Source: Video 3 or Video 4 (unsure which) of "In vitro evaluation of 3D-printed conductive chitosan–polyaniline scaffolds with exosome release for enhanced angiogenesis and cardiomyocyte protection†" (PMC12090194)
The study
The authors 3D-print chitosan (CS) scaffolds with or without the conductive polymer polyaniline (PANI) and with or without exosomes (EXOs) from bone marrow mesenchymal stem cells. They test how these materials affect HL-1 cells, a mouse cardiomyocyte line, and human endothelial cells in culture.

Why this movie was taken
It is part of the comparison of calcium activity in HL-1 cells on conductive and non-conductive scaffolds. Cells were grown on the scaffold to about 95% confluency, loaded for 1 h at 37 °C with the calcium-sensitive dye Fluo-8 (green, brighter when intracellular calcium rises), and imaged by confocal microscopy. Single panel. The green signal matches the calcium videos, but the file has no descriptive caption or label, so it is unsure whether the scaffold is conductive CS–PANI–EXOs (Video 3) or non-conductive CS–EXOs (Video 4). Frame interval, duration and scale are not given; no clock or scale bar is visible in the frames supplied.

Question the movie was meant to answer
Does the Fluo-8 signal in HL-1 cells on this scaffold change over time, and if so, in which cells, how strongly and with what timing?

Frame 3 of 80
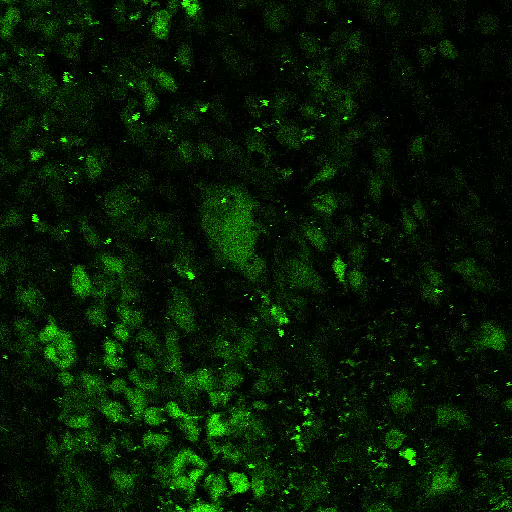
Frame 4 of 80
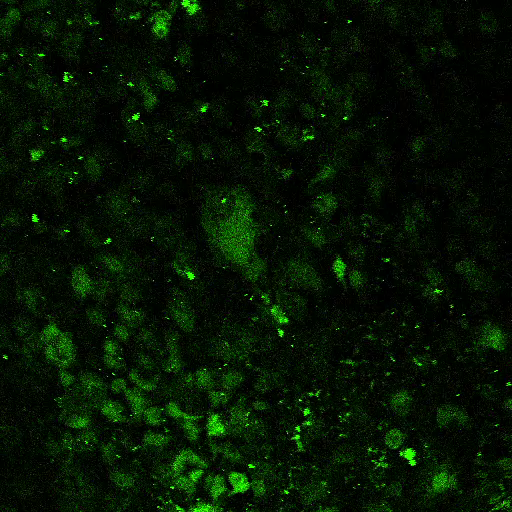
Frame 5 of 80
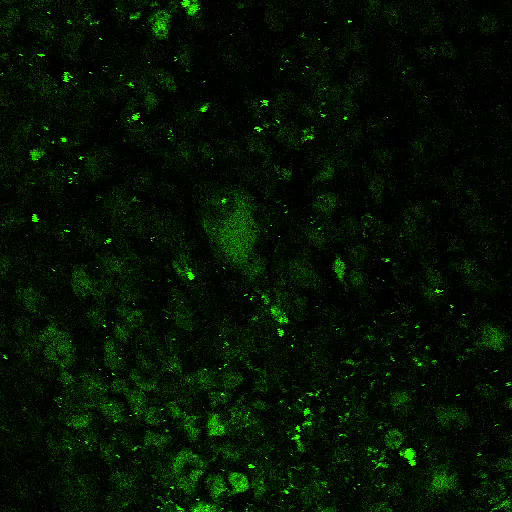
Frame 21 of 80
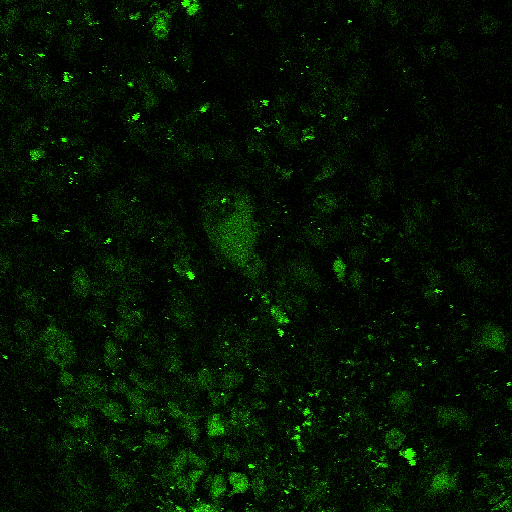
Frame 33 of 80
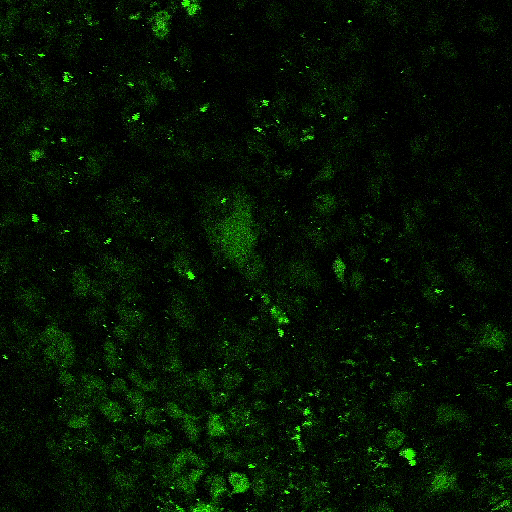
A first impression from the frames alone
Shared calcium beat is locked to exactly four frames for 20 beats. Seen: the HL-1 cells peak at frame 3 and every fourth frame to 79, and the kymograph shows no slip or visible change in peak shape. Arithmetic: 19 intervals span 76 frames without a one-frame slip, so the apparent period stays very close to a whole number of frames. Inference: a free-running pacemaker would have no reason to match the camera so closely, and the notes record that the paper's other Fluo-8 movie beats irregularly. Candidates are a stimulator, scan light entraining the cells at a fraction of the frame rate, a fixed re-entrant circuit, a very stable pacemaker, or aliasing of a faster rhythm. The cause bears directly on whether the movie shows spontaneous coupling.

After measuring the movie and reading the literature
Heart-cell beat is clock-steady; camera lock unproven
Mouse heart-muscle cells on the non-conductive scaffold share a calcium beat that returns every four camera frames (about 1.73 s) for 20 beats, and although a steady natural rhythm that happens to fit the frame rate is the likeliest reason, this single recording cannot show whether the microscope or anything else sets the beat.

The cause cannot be settled from these files: no dish was imaged at two frame intervals or laser powers. What can be checked is the beat itself, and it is real. All 20 whole-field beats peak on frames 3, 7 and so on to 79. Of 161 active cell-sized regions, 159 have their strongest rhythm at exactly four frames and 142 hit the right frame in every beat. None of 189 regions in the other Fluo-8 movie passes the same test. The file is not a copied loop: pixel noise is independent between beats. Beat height varies by 2-3%; if true height is constant, simulations favour an interval jitter near or below 0.5-1%. One of 20 beats departs: in the first, the lowest rows of frame 2 have already begun to light.

Do the cells follow the camera? The comparison leans against it. In s002, imaged at nearly the same frame interval, 51 fitted onsets fall at all phases of the frame (R=0.15). Even in its regular stretches near three frames, the phase slides forward in 5 of 5 runs. In bright-field s003, with no laser scan, HL-1 cells also beat steadily, with variation of at most about 3%. Against a simple pacemaker stand three facts: no other movie shows jitter below 1%; a random steady rhythm would avoid a slip in only about 10% of simulations and stay within a quarter frame in about 2.6%; and the early first beat could be a settling-in. I put an intrinsic pacemaker with a coincidental period at about 62%, scan entrainment at 15%, and re-entry, an unreported stimulator and aliasing each below 10%. No pacing term was found in the paper.

The source paper identifies the scaffold. The 20 peaks match the CS-EXOs trace in Fig. 5b within 0.04 s at 0.433 s per frame, and s002 matches CS-PANI-EXOs. This is therefore most likely Video 4, non-conductive, with a 1.73 s period. The train is plotted but its regularity is not discussed. The text calls the conductive scaffold's peaks 'more consistent'; in these two movies that scaffold has the larger signal, but the non-conductive one has the steadier timing. One field per condition supports no claim about the material.

Spontaneous rhythmic calcium beating in HL-1 cells is known (PMC3938655). What remains is the unusual steadiness and the near-exact frame ratio.

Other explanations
Scan-light entrainment, about 15%. For: near-integer period over 19 intervals; early first beat (1 of 20). Against: s002 phase drifts in 5 of 5 near-integer runs; the optical-pacing papers I found use added transducers, optogenetics, IR or femtosecond lasers. s002 is a different dish and scaffold, so it cannot exclude it here.
Fixed re-entrant circuit, about 9%. For: re-entry can be very regular. Against: the field fires within one frame with no rotating front resolved; 1.73 s is long. A circuit outside the field is untested.
External stimulator, about 8%. For: best natural fit to sub-percent jitter. Against: none described; 0.58 Hz is an unusual setting (inference); s002 irregular.
Aliasing of a faster rhythm, about 5%. For: four samples per beat cannot formally exclude it. Against: samples fit one exponential (factor 0.44 per frame predicts 0.39 and 0.12; measured 0.385 and 0.11, my arithmetic on); s002 pauses show slow monotonic decay; fronts inside frames are seen in only 1 of 20 beats, though this argument is weak because scan duration is unknown.
Looped, duplicated or spliced file, about 1%: refuted by checks.

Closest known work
Nearest: PMC3938655 (opened, passages): HL-1 clones with spontaneous rhythmic fluo-4 oscillations and 1-1.5 Hz electrical activity. Same line and kind of rhythm; faster, no frame-ratio or interval-jitter analysis in the passages read. New here: only the sub-percent regularity and the near-exact four-frame ratio.
PMC12090194 (source, opened): same trace in Fig. 5b, not analysed for regularity.
PMC8178324 (opened, passages): mouse and hES cardiomyocyte clusters synchronise (mean 1.25 and 1.57 s), CV analysed; similar period, other cells.
PMC9541716 (opened, passages): beat-rate variability in murine ventricular monolayers; variability is the norm there, other cells.
PMC5570338 (opened, passages): IR laser paces Fluo-4 loaded human cardiomyocytes 1:1; dedicated 20 ms IR pulses, not imaging scans.
PMC9984557 (abstract only): optical pacing with an added photoswitch. PMC2324058 (abstract only): femtosecond laser evokes calcium oscillations in non-cardiac cells.

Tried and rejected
Loop or duplicated frames: rejected. Row-by-row onset timing: finds mid-frame fronts in s002 (positive control) but in the main movie only in beat 1, so phase is bounded, not measured. An apparent rise in the last four rows of every pre-peak frame was a smoothing edge effect and vanished unsmoothed (checks vs 16). Missing fronts as evidence of locking to the frame boundary: dropped, since most s002 beats also lack a clear front. s002 intervals cluster near integers (23 of 50 within 0.15; interval-fraction R=0.40), which at first looked like partial locking; they sit just above three frames and the phase slides in 5 of 5 runs, so I do not count it as locking. Searches for laser entrainment returned no imaging-scan pacing of unmodified cardiomyocytes; absence in these searches only.

